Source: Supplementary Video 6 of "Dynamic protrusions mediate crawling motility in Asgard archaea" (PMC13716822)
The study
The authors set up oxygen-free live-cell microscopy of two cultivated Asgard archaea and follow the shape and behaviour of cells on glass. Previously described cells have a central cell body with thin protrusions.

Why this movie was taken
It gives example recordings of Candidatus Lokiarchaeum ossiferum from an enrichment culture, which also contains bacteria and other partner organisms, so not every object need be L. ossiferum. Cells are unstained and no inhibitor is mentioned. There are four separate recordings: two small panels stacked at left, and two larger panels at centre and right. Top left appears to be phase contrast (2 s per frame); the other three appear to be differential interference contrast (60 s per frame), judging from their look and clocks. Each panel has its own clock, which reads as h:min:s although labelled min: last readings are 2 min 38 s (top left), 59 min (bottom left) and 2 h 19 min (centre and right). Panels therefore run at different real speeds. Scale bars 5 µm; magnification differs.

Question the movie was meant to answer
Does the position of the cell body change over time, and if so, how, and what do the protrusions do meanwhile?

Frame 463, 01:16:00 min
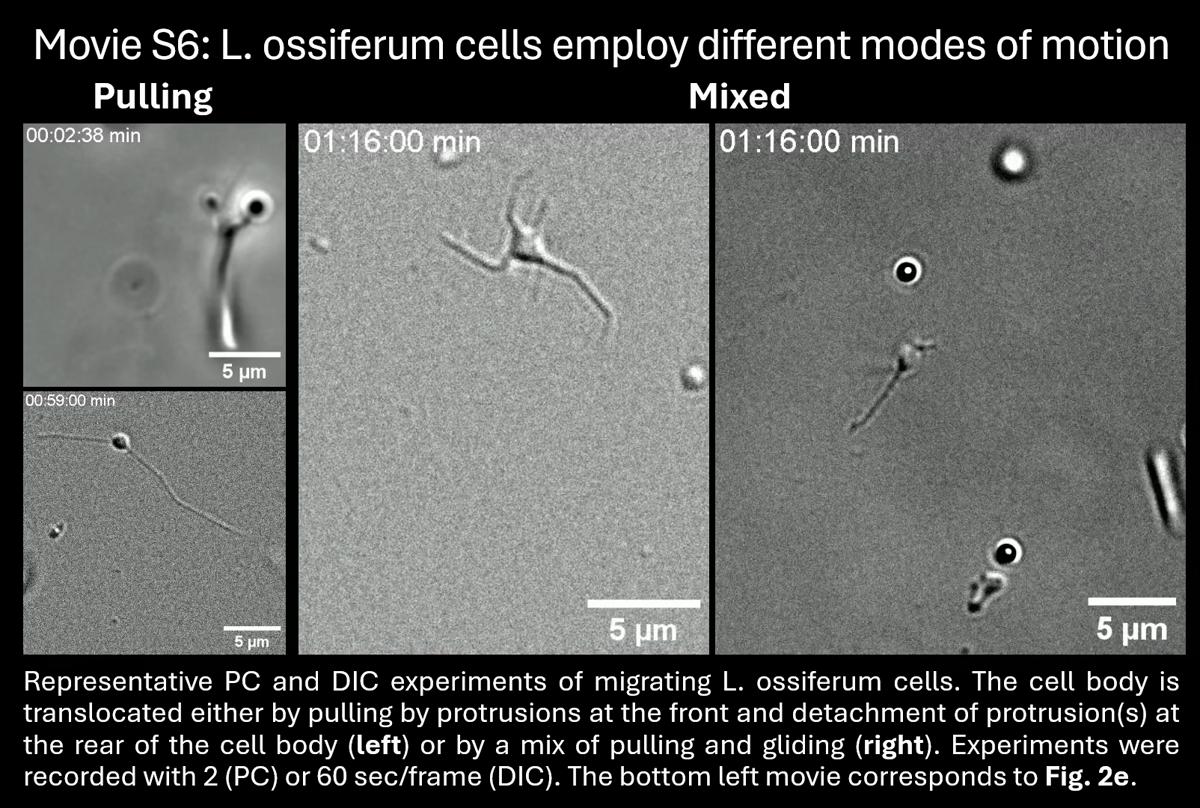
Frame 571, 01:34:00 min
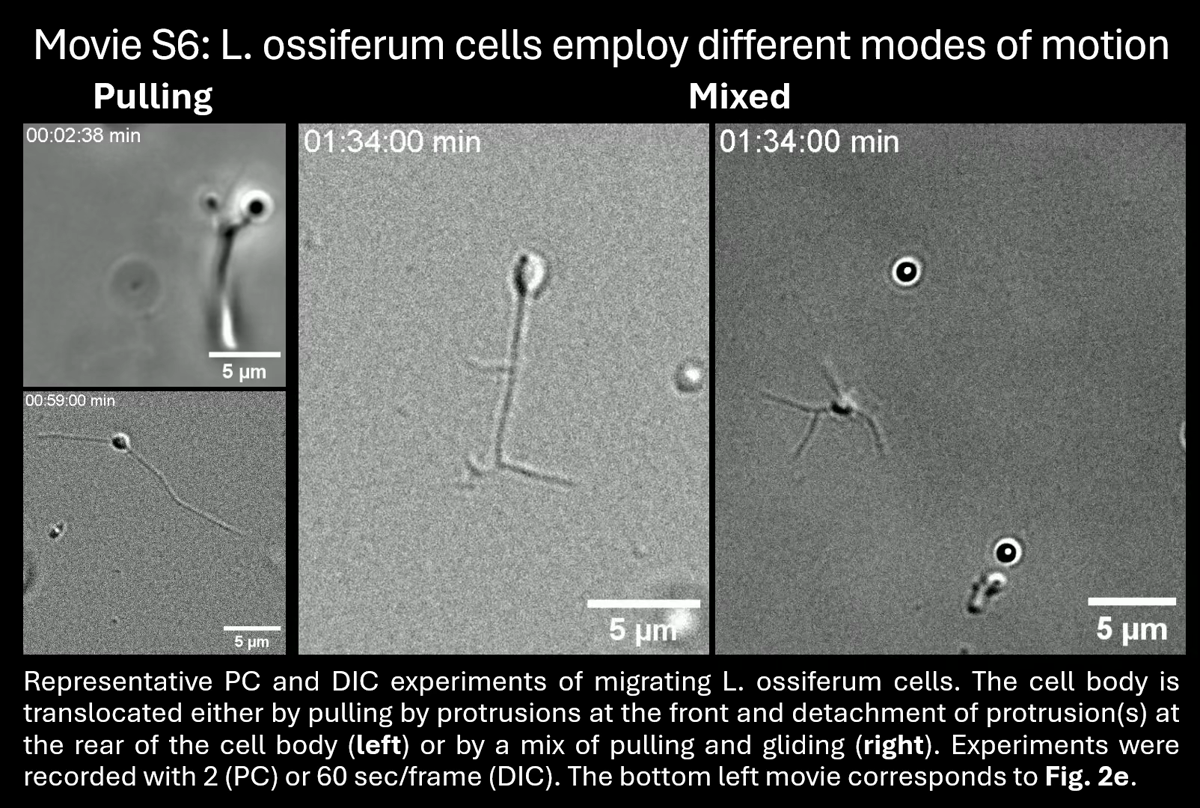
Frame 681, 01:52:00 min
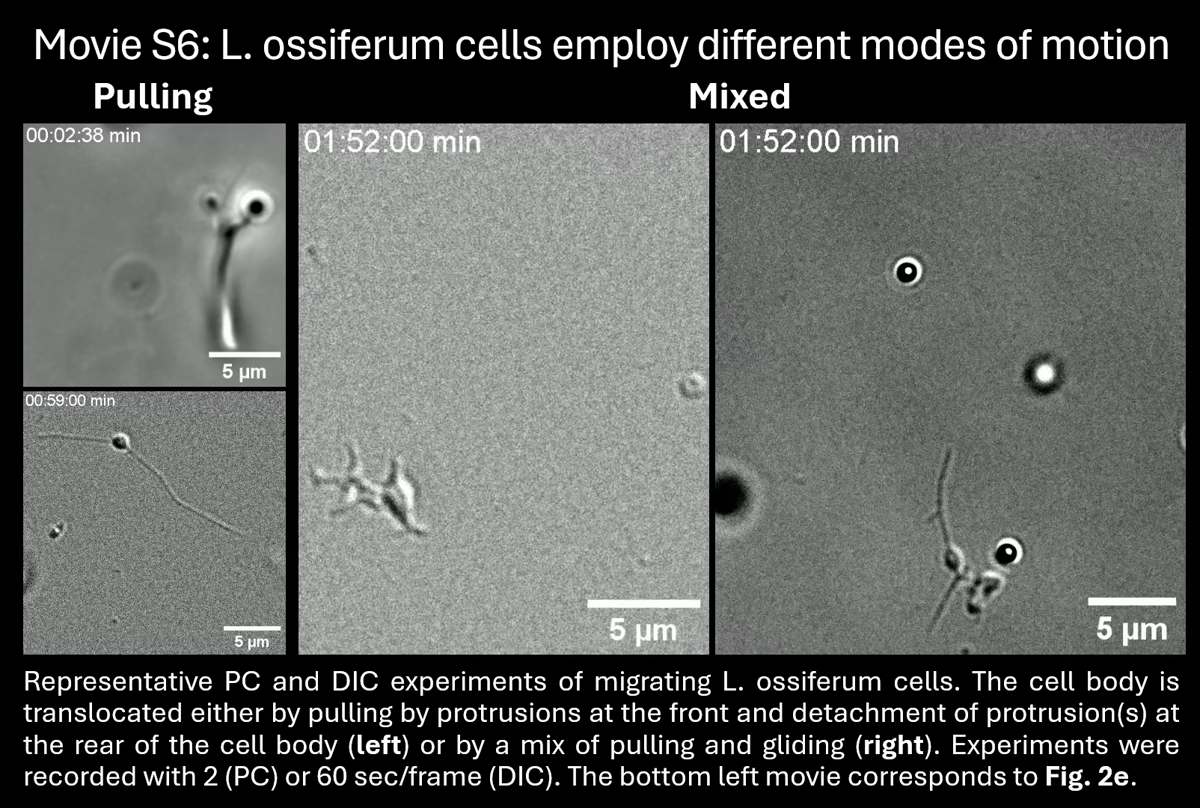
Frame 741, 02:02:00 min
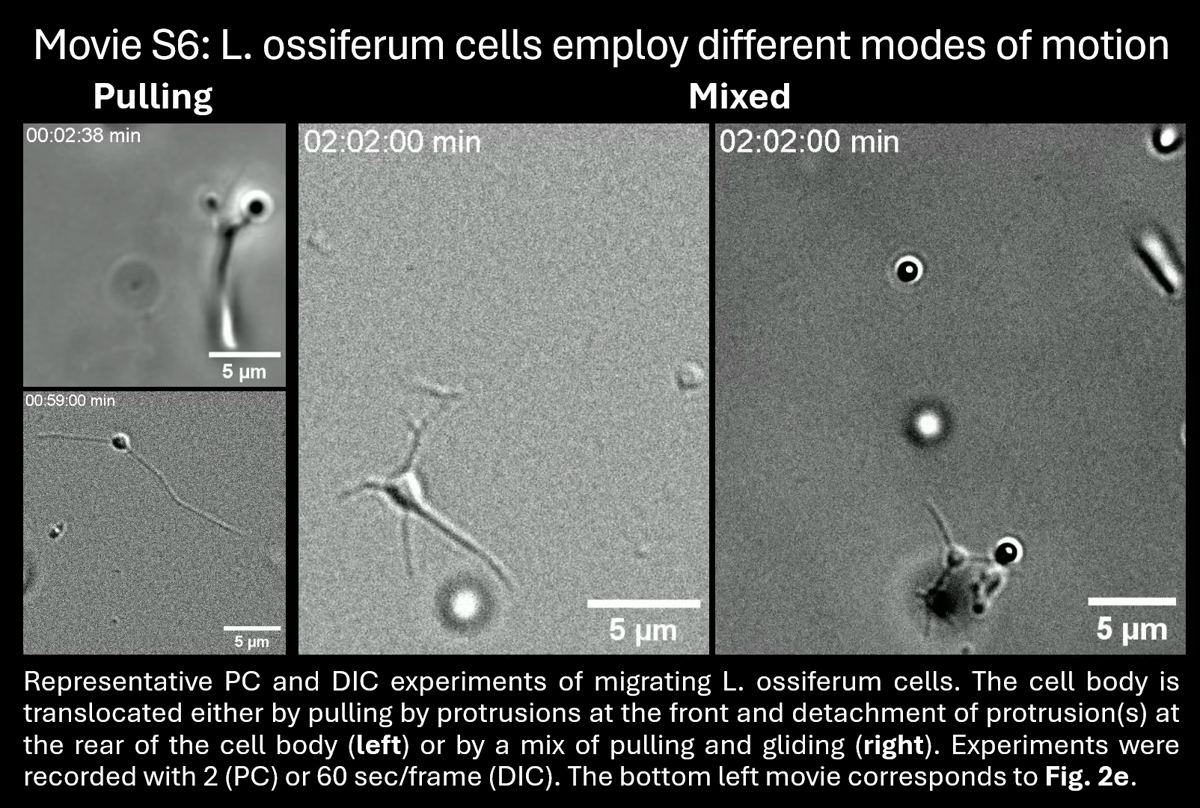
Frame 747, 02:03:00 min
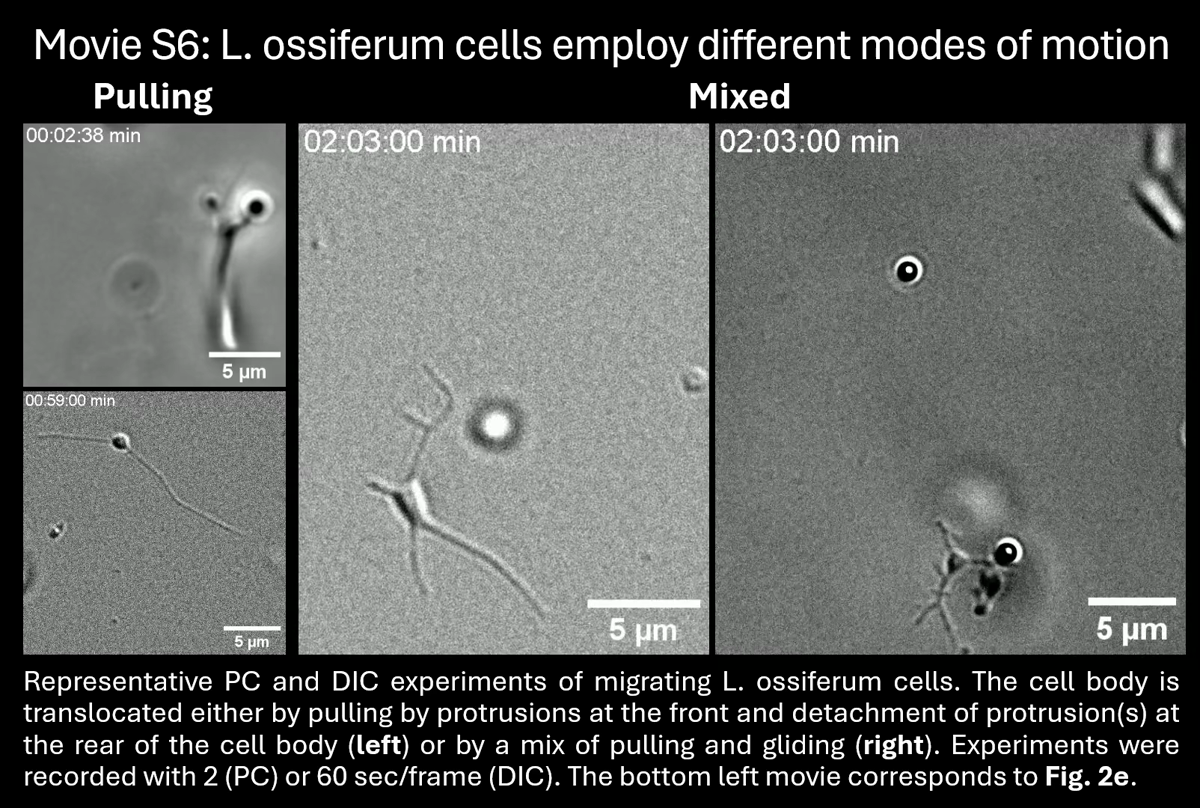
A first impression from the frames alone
The body moves along a straight strand whose total length is nearly conserved, with the distal fork fixed. Seen: at 1:34 the rounded body ends a single straight process about 8-9 um long. One minute later the body is more than 3 um along that line, the fork has not moved, and a straight strand reaches back to about where the body had been. Front and rear lengths still total roughly 8.5 um. Simple front shortening with rear detachment does not predict a matching straight strand behind. Inference: the body slides along an anchored continuous tube or core, or cytoplasm flows through a tube as a travelling bulge, or the body is pulled and spins out a new tether that happens to match. These are three different mechanisms with one silhouette.

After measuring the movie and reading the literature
Archaeal cell body moves between two anchored ends
In one event in one cell the body moved about 3 µm along its own straight thread within a minute, leaving a straight strand whose end stayed where the body had been; how the body moved, by pulling or by sliding, could not be tested.

What could not be tested comes first. No membrane or actin mark exists, this event was sampled once a minute, and the paper's figures could not be opened. The cause of the movement is therefore inferred.

The observation itself stands, in one event. A rounded body in the central recording sits at the end of a straight process that ends in a fork. Between 1:34 and 1:35 it moves 3.2 µm down that line, pauses, then moves on. A straight strand appears behind it, its tip at the body's former rear edge, and the tip keeps its place within 0.2 µm in four images over 3 min. The front strand falls from 7.1 to 1.3 µm while the rear one reaches 5.5 µm. The fork is stationary to about 0.3 µm by eye. At 1:39 the rear strand loosens, bends and is then drawn in.

The conserved total says less than the first reader hoped. My figure of 8.8-8.9 µm assumes one fork position throughout, and two fixed ends on a straight path must give a constant sum under any mechanism. Of five events examined, one is clear and one ambiguous: at bottom left a rear strand ends near the old body position, but an older rear process was there. Three fail: the centre cell at 2:04-2:08 shrinks from about 15.8 to 13.1 µm by eye, the top-left cell leaves only a buckled strand, and in Video 7 the front tip also advances.

I favour pulling against a rear adhesion that draws out a tether, at about 0.55. In Video 7 a rear tip holds for about 55 s, then recoils 2.5 µm while the body leaps about 2 µm within seconds. That shows tension at the rear; but the body had advanced only about 0.8 µm while the tip was held, so it does not show a long tether being paid out. In the top-left cell a thickening first keeps its distance ahead of the body, then is gained upon, and at other times moves alone. It is not a usable mark. Sliding or flow through a tube stays possible at about 0.3.

The paper already reports pulling, spring-like shortening, gliding and constant total protrusion length; a reviewer noted rear buckling and reabsorption. Soma movement along a process with later tail retraction is known in Schwann cells. What remains is one archaeal event with a rear strand anchored at the old body site. I claim no general rule for L. ossiferum. Imaging at 1-2 s with marked membrane and surface would decide.

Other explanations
(a) Sliding along, or flow as a travelling bulge through, a continuous anchored tube or core: about 0.3. FOR: bead-on-string shape, steady body size, coaxial straight strands; the paper proposes treadmilling or front/rear (de)polymerisation for gliding; in the top-left cell a dark thickening can move along the strand on its own (gap to body 1.9 -> 2.9 µm, frames 109-121, body still). AGAINST: no strand extends beyond the body at 571. Undecided: in that top-left cell the thickening travelled 1.1 µm while the body moved 1.4 µm (117-163, gap 2.5-3.2 µm), suggesting the strand moved with the body, but afterwards the body gained on it (gap 2.5 -> 2.2 µm, to 175). Because the thickening moves by itself it is not a valid mark. Strand contrast does not separate the models: rear 54-59, front 49.5-72 in various frames. (b) A separately grown new rear protrusion: needs ~3 µm/min against reported 1.5 ± 0.6 µm/min and a stop at the old position: about 0.05. (c) Drift, focus or splice artefact: about 0.03. Remainder unassigned.

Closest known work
Nearest opened: PMC13716822 (source, passages): same pulling, gliding, spring and constant-length statements; left as new is only the anchored rear strand at the old body site, 1 event. PMC3522601 (Schwann cells, passages opened): soma moves from one end of a long process to the other and the back part retracts; a far larger eukaryotic cell with myosin II. PMC11790904 (neurons, passages opened): leading-process extension raises membrane tension before somal translocation; mechanism measured there, not here. Abstract openings only: PMC9786993 (retraction fibres left in the wake of migrating cells), PMC6334941 (transport of solid bodies along membrane tethers), PMC9834061 (L. ossiferum actin cytoskeleton).

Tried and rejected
Length conservation as a test: 3 of 5 events fail it, and the clear case uses an assumed fixed fork. Strand contrast as thickness: overlapping values. Body area as a membrane budget: flat, predicted by all models. Side branch at 571 as a mark: gone at 577. Top-left thickening as a mark: moves on its own. Video 7 automatic body centroid: contaminated by the front strand in some frames, front tip ran off the crop, so front length was not measured. First segmentation failed. Centre 753-777, by eye: front ~8.8 -> 2.8, rear ~6.9 -> 10.3, sum ~15.8 -> 13.1 µm; a rear strand was already there.

